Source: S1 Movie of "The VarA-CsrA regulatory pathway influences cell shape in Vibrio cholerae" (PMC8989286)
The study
The authors work with the cholera bacterium Vibrio cholerae, O1 El Tor strain A1552. They delete genes of the VarS/VarA two-component signalling system, which acts mainly through the RNA-binding regulator CsrA, and study the mutant cells at different stages of growth using microscopy, cell wall analysis and genetics.

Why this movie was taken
It follows live cells lacking varA (ΔvarA) after a change of growth conditions. The bacteria were pre-grown for 20 h in LB, diluted 1:100 into fresh LB, loaded into a 35 mm imaging dish and kept at room temperature on an inverted Zeiss LSM700 confocal microscope. One field is shown, with cells in green on black; the text does not say what the green signal is. No wild-type panel is included. Images were taken every 5 min for 2.5 h (31 frames); the clock at top right runs from 0 to 150 min. Scale bar 10 µm.

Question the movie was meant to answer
What happens to the shape, size and number of ΔvarA cells from an old culture once they are in fresh medium?

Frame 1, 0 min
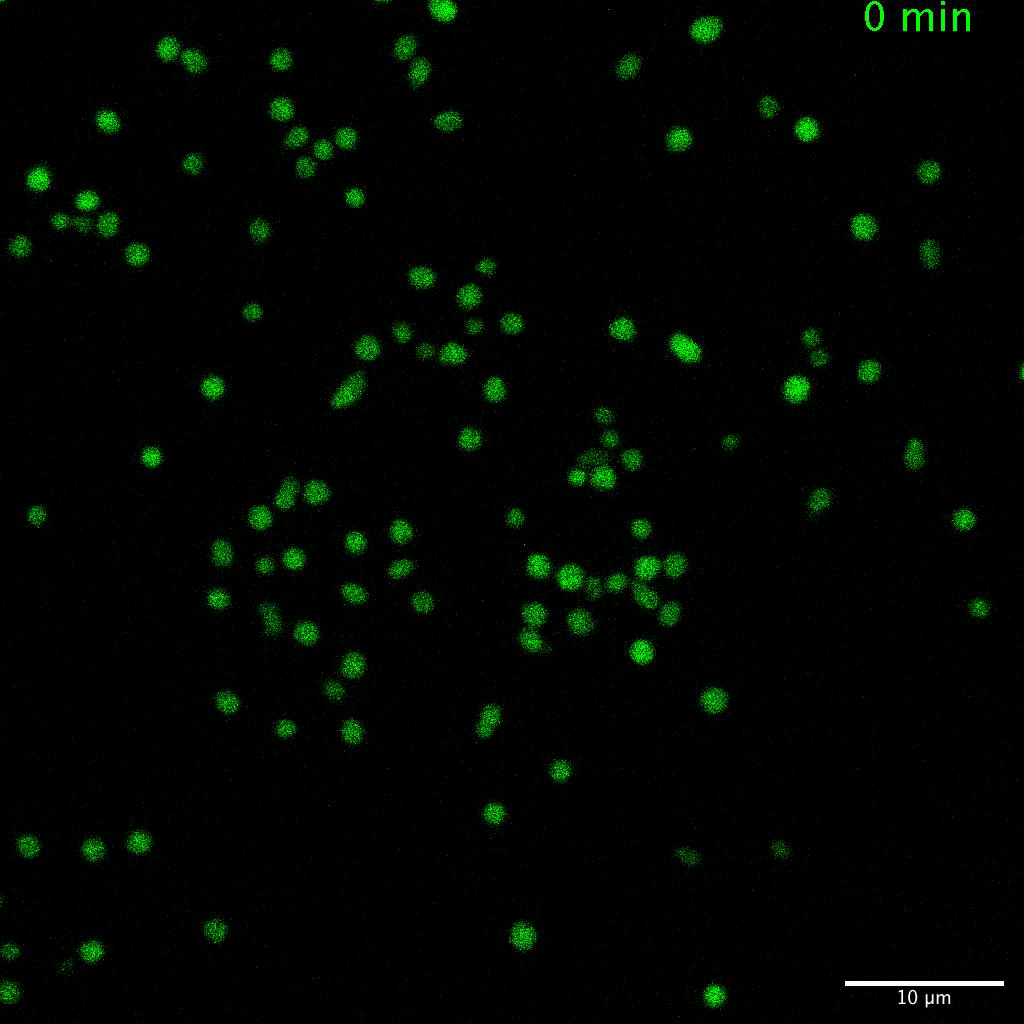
*Vibrio cholerae* is normally a curved rod. Its shape is held by a peptidoglycan wall, which MreB-guided synthesis lengthens along the sides and the FtsZ-dependent division machinery closes at mid-cell. In related work, the sensor VarS activates VarA, which switches on small RNAs (CsrB, C and D) that soak up the RNA-binding protein CsrA (PMC6550530). Without VarA, CsrA should stay largely unrestrained and keep altering the translation and stability of many mRNAs, including metabolic ones that could affect wall building. Here, old ΔvarA cells meet fresh LB, which tests whether they are alive, and whether their shape is a fixed defect or a state that renewed growth can reverse.

At the start, most of the roughly one hundred cells are round to slightly oval, about 1.2–1.7 µm across, so they appear to have lost the rod form. Upright rods would also look round, and the round cells are only about a tenth broader than the few rod-like ones in the same field, so width alone does not exclude some standing rods; the largest spheres are too broad for that. A few cells are elongated or two-lobed, perhaps less rounded cells or cells stopped in division. The signal fills each cell, as a cytoplasmic fluorescent protein would, suggesting intact envelopes. Dim, small profiles may simply lie out of focus. One frame cannot show growth, and without wild type the rounding cannot be pinned on varA loss from this movie alone.

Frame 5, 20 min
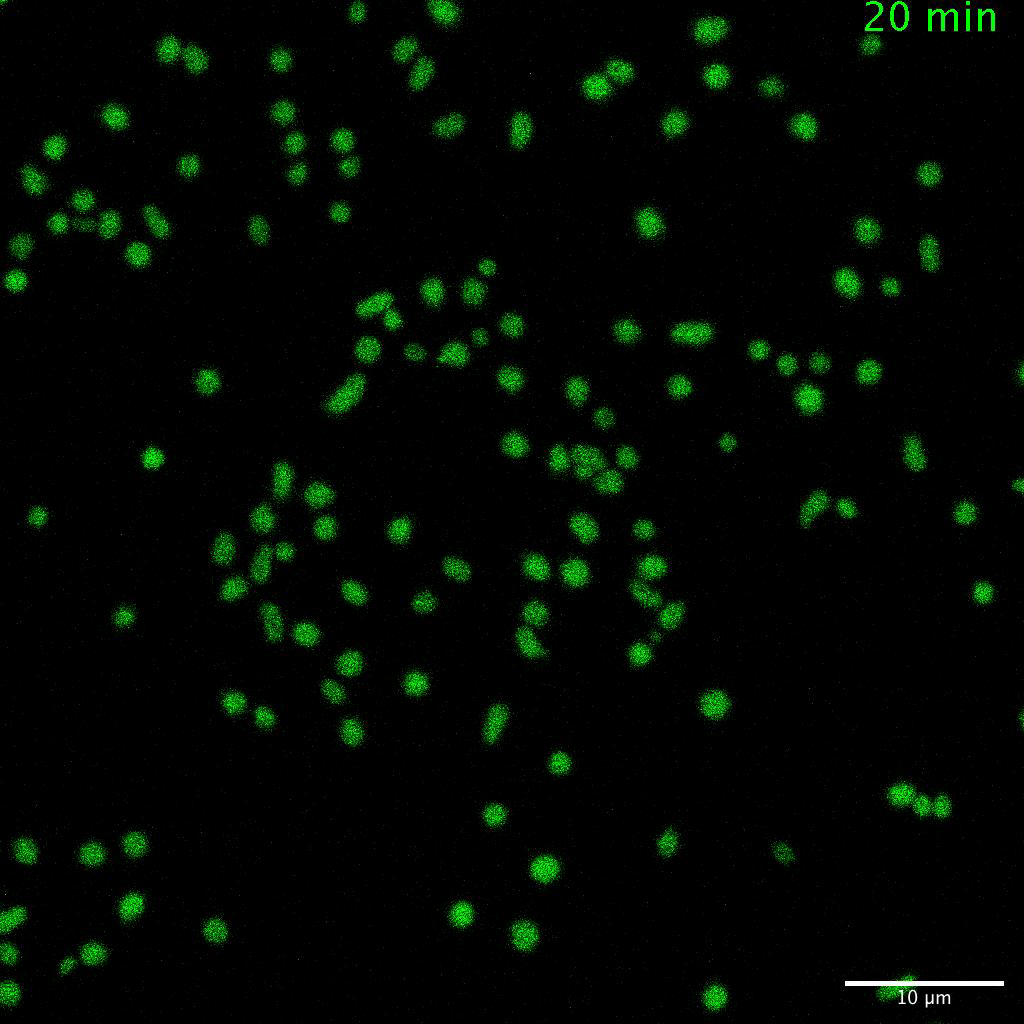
Growth has already restarted slowly: the cells are probably taking up nutrients and rebuilding ribosomes and wall precursors, and where the new wall goes depends on the shape each cell starts with. Cells that were already oval or two-lobed become about 16% longer in 20 min with almost no widening; the two-lobed cell below the central clusters goes from roughly 2.1 to 2.5 µm and its waist becomes less distinct. Side-wall insertion of peptidoglycan, probably MreB-guided, would lengthen a cell this way. A tilted cell settling flat would also look longer, but the gain is shared by most of the elongated cells.

Round cells keep their form yet enlarge a little, by about 8% in both length and width, or roughly a sixth in area. They thus seem to swell before they have a long axis to extend along, although some stay unchanged and a small focus shift could add to the effect. So 20 min in fresh LB does not restore the rod, and no cell clearly divides.

The field holds more cells, but much of the gain is arrival: a trio appears at 10 min in previously empty space, following a blurred smear nearby, as expected for cells sinking into focus.

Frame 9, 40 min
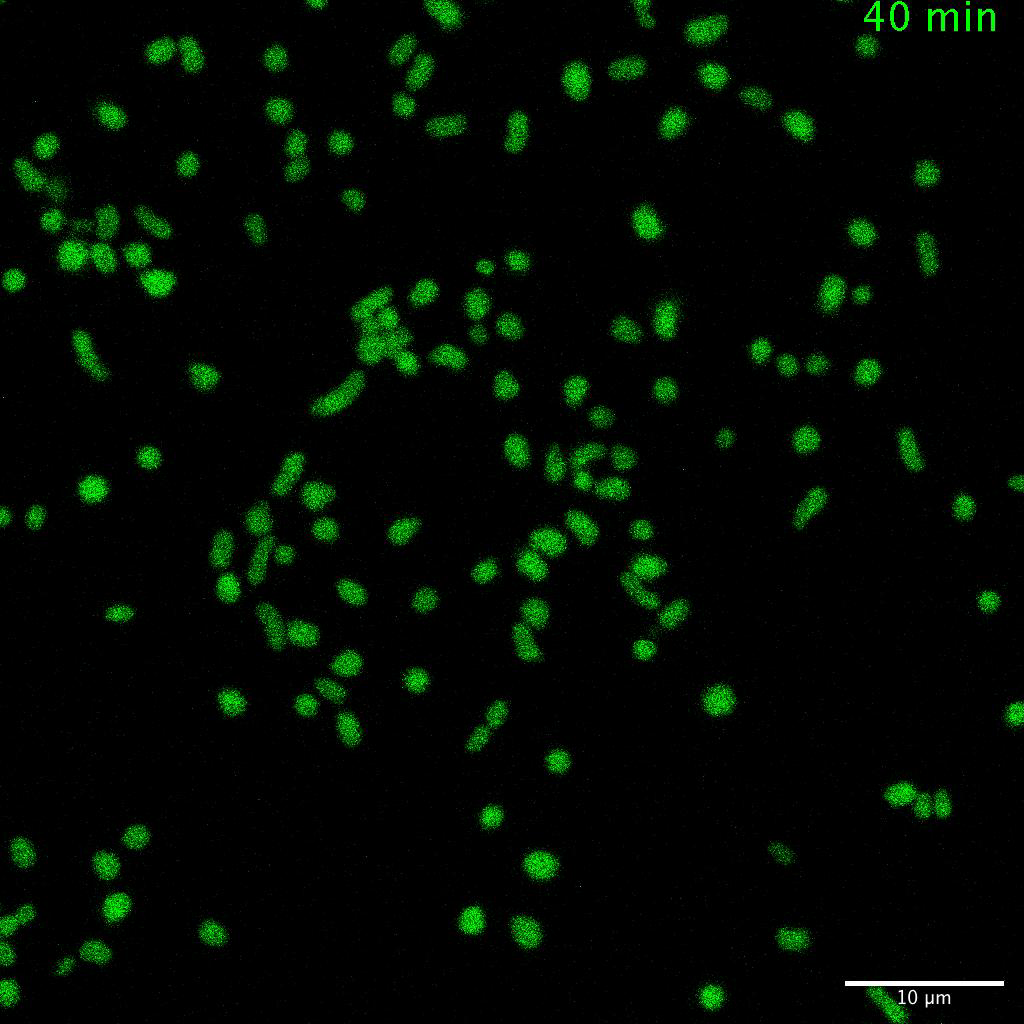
The population is speeding up: many cells are now lengthening, and the division machinery is working in at least one. The two-lobed cell below the central clusters reached about 4 µm, and its waist deepened over the last 10–15 min until two short, rod-like halves barely touch. FtsZ-directed septal synthesis probably drives this pinching, although cytoplasmic fluorescence cannot show whether the wall has fully closed.

Elongated cells lengthened by about a fifth in 20 min with no widening, the longest in the central group reaching roughly 4 µm. That steadiness in cells already lying flat favours side-wall growth over tilting and strengthens the earlier hint. Round cells gained less, about 14% in area, but roughly a quarter of them have become clearly oval, so rounding seems at least partly reversible. One large sphere below the central clusters keeps its form while creeping from about 1.8 to 2 µm across: it is growing, but has not yet settled on a long axis. Recovery is thus uneven, perhaps reflecting different lag times or wall damage.

Arrivals and clumping still inflate local numbers: one rod appears at 30 min in empty space.

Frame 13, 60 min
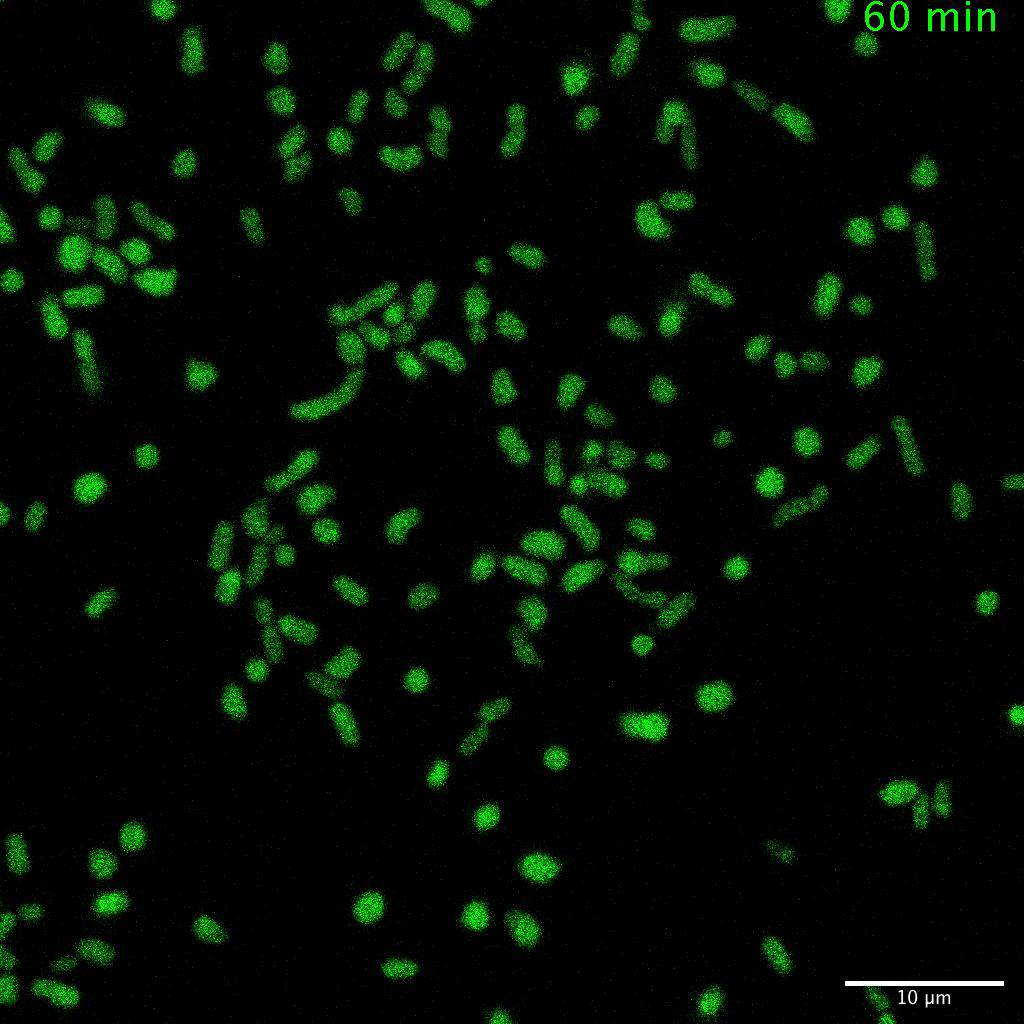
Growth has become general, and the division machinery now works in several lineages, so the population is entering its growth phase. Many cells that were short ovals at 40 min are now rods: one in the central group lengthens from about 2 to 3 µm while keeping much of its width, as side-wall insertion would do. The longest cell reaches about 5.5 µm and bows, perhaps regaining *Vibrio* curvature, yet shows no clear waist, so elongation can run ahead of division.

At least five other slim, elongated cells now have waists or near-separated halves. In the earlier pair, the halves swing to different angles, which suggests that septation is complete or nearly so. The dividing cells are mainly the slimmer rods, probably those with the shortest lag.

The 2 µm sphere has begun to lengthen slightly, so it was delayed rather than inert, while several smaller round cells barely change. Wide, bright cells still arrive from above, so the rising count mixes settling with division.

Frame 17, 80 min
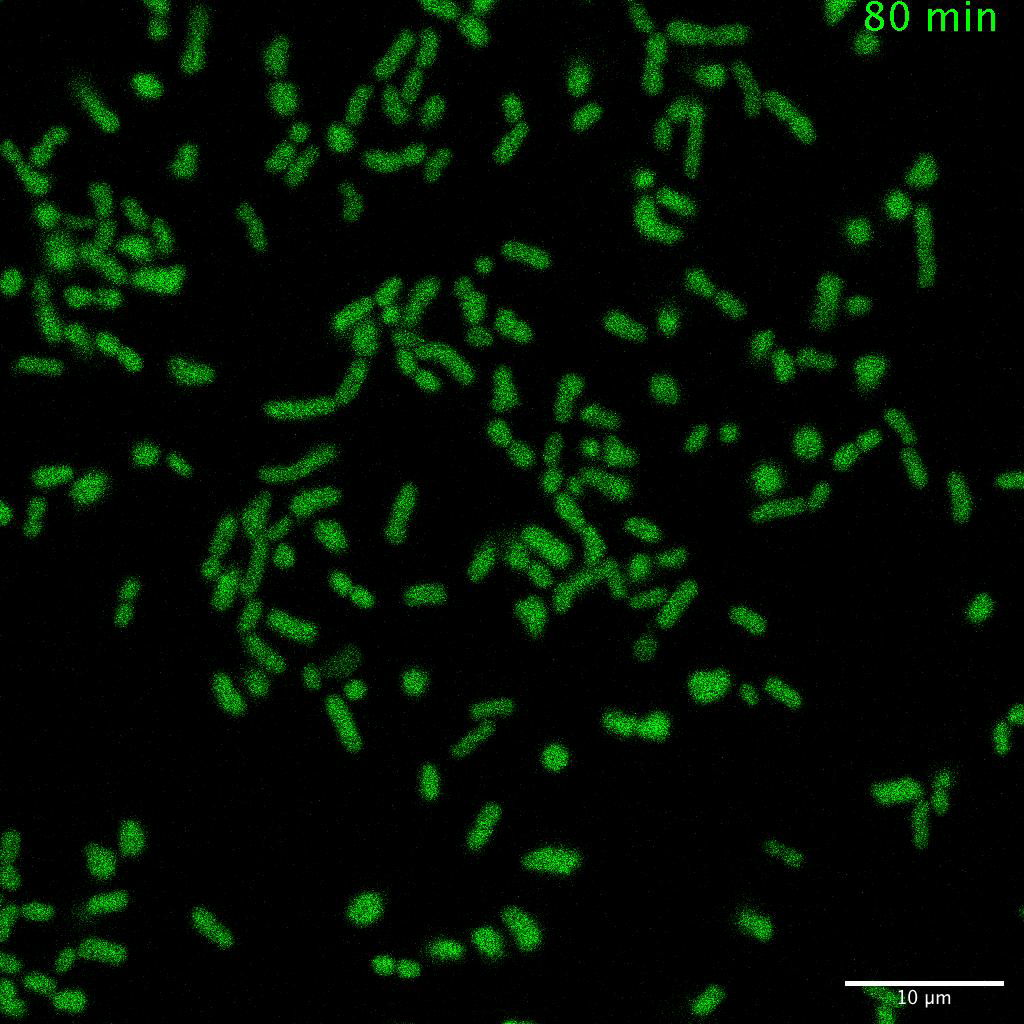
Division now follows elongation across much of the population, so multiplication as well as settling is raising the count. The longest cell grew to about 7 µm and split into unequal, sharply angled pieces of roughly 4.5 and 3 µm, so its division was delayed rather than blocked. Short cells also divide, with a 2–2.5 µm oval becoming two small lobes.

Division has also reached the wider cells: one about 1.7 µm wide lengthened from 3 to 4 µm, then pinched at the middle. One half is slimmer, perhaps because new side wall is being built at a narrower diameter while older, wider wall persists. A nearly round cell became a rod about 3 µm long over several frames, strengthening the case for reversible rounding.

Recovery remains uneven: several spheres scarcely change, and two rounded cells have become triangular or pear-shaped, suggesting growth without a settled long axis.

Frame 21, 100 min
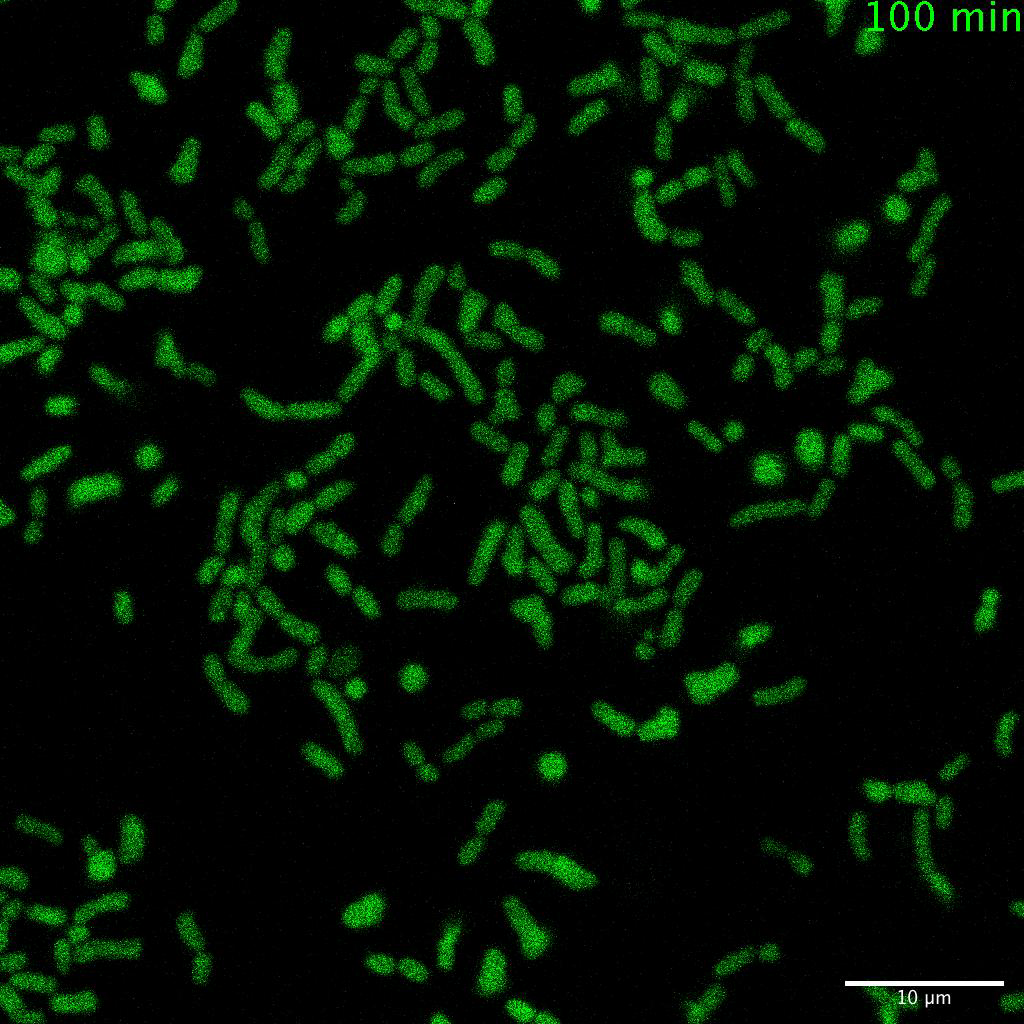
The mutant is now in sustained growth, with some lineages completing another division cycle. The two halves of the cell that pinched at 40 min each gain a waist from about 85 min and are now four small rods, about an hour after the first pinch. The larger daughter of the formerly longest cell also lengthens from about 4.5 to over 6 µm and gains its own waist roughly 20 min after the earlier split, as if catching up after a delayed division. Septation thus repeats in the absence of VarA.

Rods probably emerge partly by dilution of old wall: synthesis adds narrower cylinders while wide regions persist. An oval left of the central group extends a slim arm from its broad body, with a constriction between them, and a pear-shaped cell grows a similar side arm. In other work, *V. cholerae* spheroplasts recover in a similar way, through branches of normal rod width built by the MreB-associated synthase PBP2 (PMC10602287). The wide cell that pinched earlier has separated into a slim rod and a broad wedge. The former 2 µm sphere lengthens from about 3.5 to 5 µm.

The triangular cell becomes more clearly three-cornered, as if growing along competing axes. Several spheres still barely change, and a few arrivals still add to the count.

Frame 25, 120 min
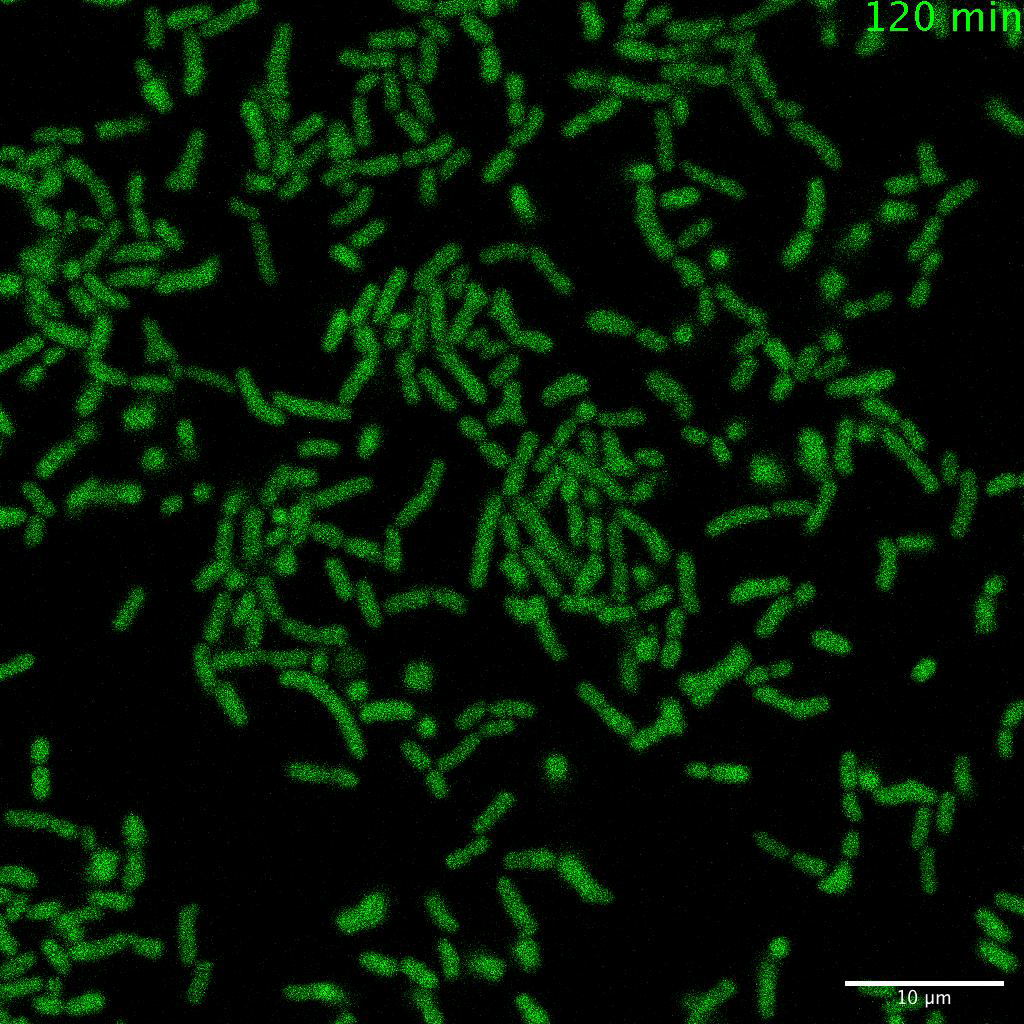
The mutant population is growing quickly, and division is now sorting slim, new-looking cell bodies away from broad ones. The pear-shaped cell near the bottom splits where its slim arm meets its swollen end, leaving a rod and a small rounded stub. The nearby wide cell, which descends from the 2 µm sphere, grows from about 5 to nearly 7 µm and then pinches into a slimmer rod and a broad partner. A flared cell below the central cluster goes from about 3.3 to 4.7 µm without dividing, mostly through its narrower arm, and keeps its swollen end. These cases strengthen the dilution idea: old, wide wall is probably inherited by one daughter while new side wall is built at rod width.

Ordinary rods also keep lengthening. One at the left edge of the central cluster goes from about 4.2 to 6.2 µm with no waist, so it roughly keeps pace with a 35–40 min mass doubling while its division lags. Many newcomers in open spaces are now rods or constricted pairs, so recovery probably follows fresh medium rather than contact with the dish, unless they came off growing clusters. A few spheres and three-cornered cells persist, so recovery is still incomplete.

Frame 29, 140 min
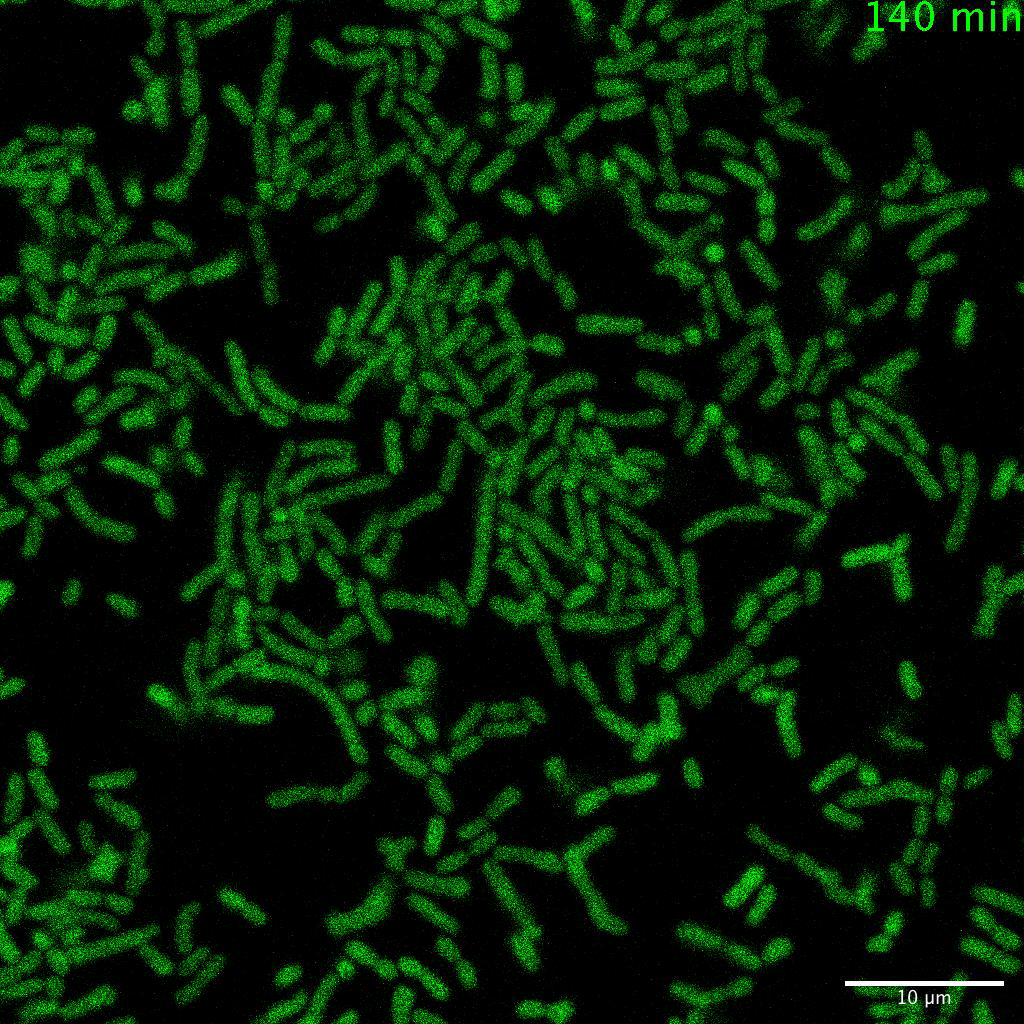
The ΔvarA population is growing fast and is now mostly rods, but one misshapen cell apparently fails. The flared cell below the central cluster, which had been growing steadily, loses about a third of its signal between 120 and 125 min, while most of the field does not dim. It keeps its outline yet stops lengthening, at about 5 µm, and stays dim. A sudden drop with arrested growth suggests that its envelope was breached and cytoplasmic protein leaked out, perhaps at a weak place in its irregular wall; no viability dye confirms death.

A slim rod at the right edge of the central cluster lengthens from about 3.5 to 5 µm without obvious widening; if that is exponential, its mass doubles in roughly 40 min. Two neighbouring rods to its right, already side by side, each pinch into two, and a curved cell below them splits unequally. Elongation and septation are not always coupled, though: the undivided rod at the cluster's left edge reaches about 8.6 µm, doubling in 40 min without a waist.

A wide cell near the bottom now shows a side arm of about 2.5 µm. The arm appears within 5–10 min after haze at that spot, so it, or an attached daughter, probably tilted into focus rather than grew that fast. Arrivals still blur the count. Few clear spheres remain.

